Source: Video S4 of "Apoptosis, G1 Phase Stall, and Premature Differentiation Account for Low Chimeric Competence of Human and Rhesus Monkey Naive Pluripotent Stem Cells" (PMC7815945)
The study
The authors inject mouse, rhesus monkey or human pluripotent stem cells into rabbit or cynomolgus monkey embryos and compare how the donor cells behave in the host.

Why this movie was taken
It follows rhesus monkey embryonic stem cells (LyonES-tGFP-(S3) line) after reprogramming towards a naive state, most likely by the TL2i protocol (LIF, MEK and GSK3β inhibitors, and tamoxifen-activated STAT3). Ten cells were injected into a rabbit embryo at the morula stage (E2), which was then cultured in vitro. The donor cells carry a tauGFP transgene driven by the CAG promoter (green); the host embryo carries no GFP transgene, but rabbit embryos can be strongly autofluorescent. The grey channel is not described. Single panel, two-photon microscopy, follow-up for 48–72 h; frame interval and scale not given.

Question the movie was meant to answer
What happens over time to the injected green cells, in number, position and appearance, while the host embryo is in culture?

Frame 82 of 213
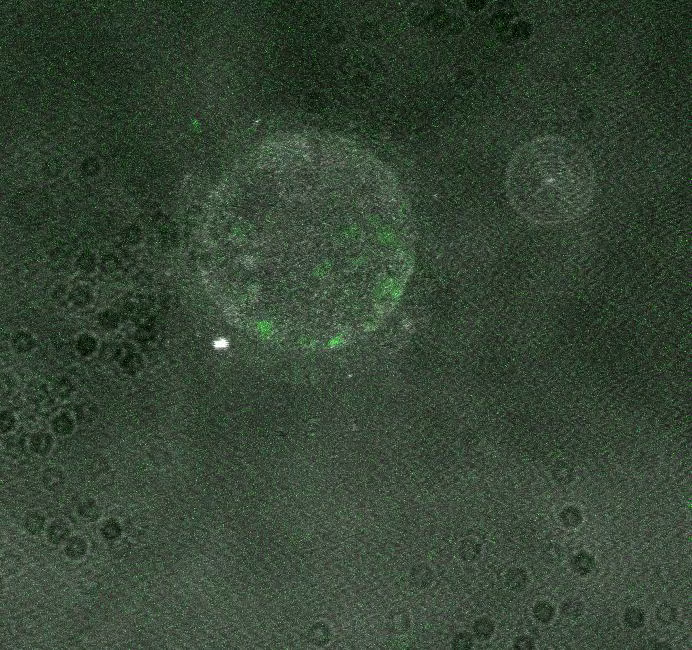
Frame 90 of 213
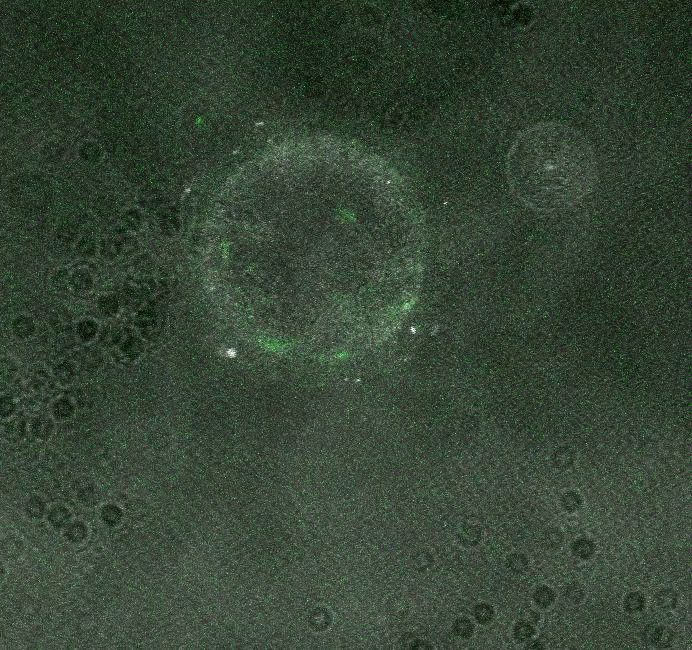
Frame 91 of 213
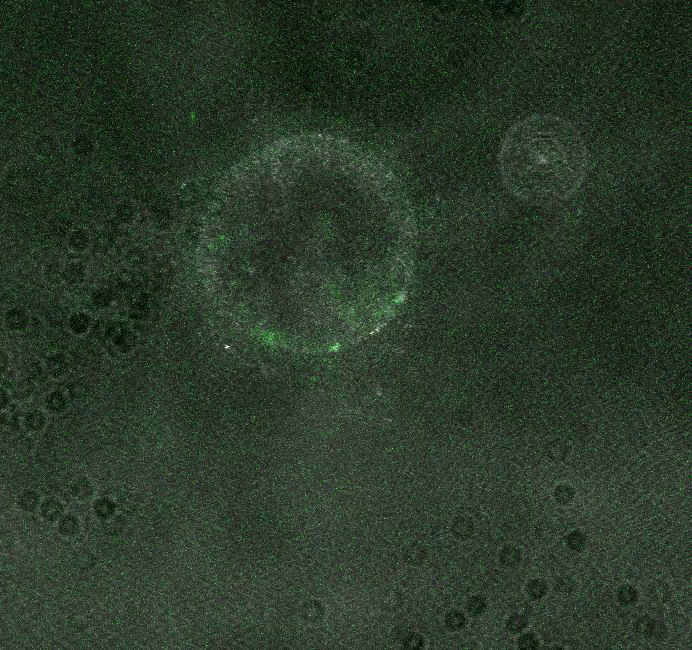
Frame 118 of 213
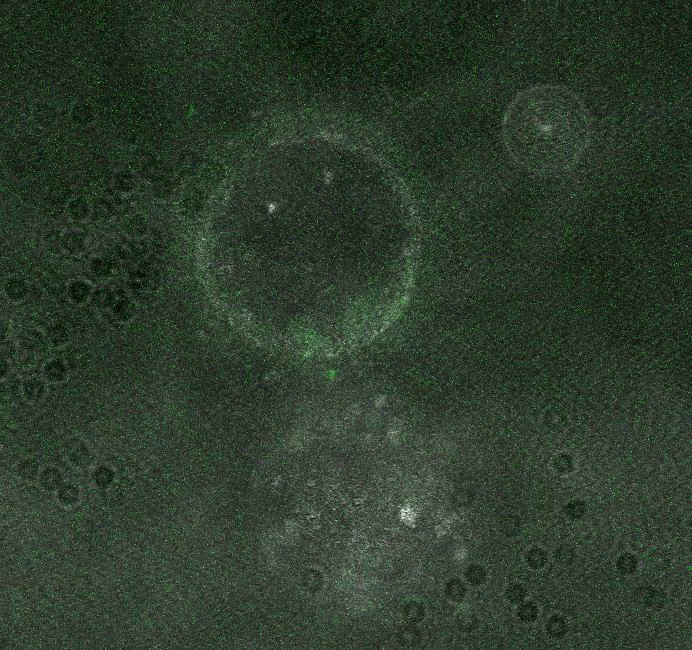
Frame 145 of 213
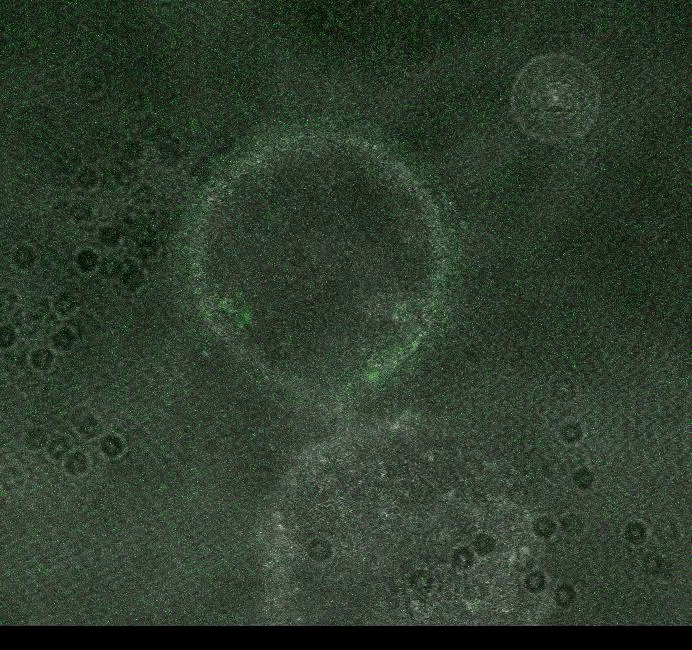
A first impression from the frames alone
A small tauGFP-rich piece sits outside the rim exactly where the hatching neck later opens. Seen: a small spot bright almost only in the tauGFP channel lies just outside the rim at frames 116-122, with fainter traces at the same place from about 97 and at 128. The neck becomes visible there from about frame 131. Inference: a donor cell or fragment may be lodged in, or already pushed through, the coat opening, which may be the injection hole. It would then be expelled ahead of or with the hatching tissue. The notes recorded this piece only as excluded cell or debris and did not connect it to the neck.

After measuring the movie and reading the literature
Green fragment beside a hatching embryo's neck
In one rabbit embryo injected with monkey cells, a small green piece, probably from an injected cell, lay for about 30 frames at the thin neck through which the embryo was squeezing out of its coat; whether it lay in the opening, and whether that was the injection hole, could not be tested.

What could not be tested comes first: no depth series, coat label or mark of the injection site exists, so neither the position of the green piece within the opening nor the origin of that opening can be decided. Everything below rests on one spot in one embryo.

As this rabbit blastocyst leaves its coat, it squeezes through a narrow neck at its lower side. A compact green piece lies there in 16 of 16 frames 110-125, 19-31 px outside the fitted rim, although in only five of those frames is it very bright. In four of four ten-frame blocks from 90 to 129 it is the strongest green angle around the embryo. Its colour falls at the dim end of the range of donor cells; the contrast with grey debris rests on one grain. At about 9 px across it is a small cell or a fragment.

The first reader's order does not hold. The stalk is already rising above background at frames 85-95, not 131, and the green appears in those same few frames, then stays on a node of the stalk until about 131. The piece accompanies the herniation and is not shown to precede it.

A mechanical reading is simplest, but inferred. Cells were injected under the zona of a morula, so the coat had been penetrated and donor cells lay against it. As the blastocyst expands, tissue and debris near a hole would be pressed out. A donor cell beside the site is lost at about frame 97 as the spot strengthens, but both coexist at 87-96, so passage through the coat is not shown. Later expulsion is not shown either.

Other measurements also count against it. Diffuse green excess remains in the stalk until about frame 138, after the compact spot has faded, which favours some autofluorescence, a problem the authors acknowledge and which makes the coat green in Fig. 7. Loose green material lay outside the embryo earlier. None of the four other movies shows a sustained green piece outside the rim at the neck; one has a faint speck on the rim at the hatching side, two push out non-green pieces, and one shows nothing.

The source passages and the three figures examined do not mention it; the Fig. S1 image was not seen. Excluded cells under the zona at hatching and exit through artificial holes are known. What remains is a small example joining the two, of modest interest: a caution that donor material may sometimes be lost mechanically.

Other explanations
1. Autofluorescent or dying host material in the neck, about 25%. For: the paper warns of autofluorescence from dying cells and devotes Fig. S1 to it (legend only); a green coat shows in Fig. 7; diffuse green excess in the stalk to about 138. Against: the compact spot is greener than the stalk, and neck green falls to or below its flanks from 145 while grey stays high.
2. Donor debris outside the coat since injection, unrelated to the neck, about 20%. For: a green object far outside the embryo at frames 19-75; another weak persistent green speck in the ring near 269 degrees. Against: no spot at the site in frames 50-79; coincidence with the stalk. Focus change could explain its onset.
3. Overlap of different depths, about 20%. For: a single undescribed plane, about threefold brightness fluctuation. Against: moves with the embryo.
4. Noise or compression, under 2%.
5. The piece determines the exit site, under 5%, untested; spot and stalk arise together.
Rivals overlap and do not sum to one.

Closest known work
Nearest opened: PMC7813684 (passages): bovine blastocysts, over 42% with cells or fragments under the zona, seen at hatching and inside the empty zona. Same: excluded cells between embryo and coat at hatching. Differs: host cells, none described at the exit in passages read.
PMC3606362 (opened, passages): artificial zona holes in mouse morulas; hatching through them, preferentially the largest. Differs: no donor cells.
Listings only, unopened: PMC5383253 (figure-of-eight hatching); PMC8564066, PMC5911372 (piezo zona holes); PMC8356461 (expelled debris within zona).
Left as new: one example of a probable donor fragment at the hatching neck of an injected embryo. Four searches found no paper on this; that is a limited search.

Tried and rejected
Noise or compression. Saturation and repeated frames. One cell crossing the coat: the radial kymograph suggests outward movement, but the control sector shifts too and two objects coexist at 87-96. Spot before neck: not supported. Link to green in the outer mass at 158: no continuous track. First ring script failed at plotting, rerun as a check.

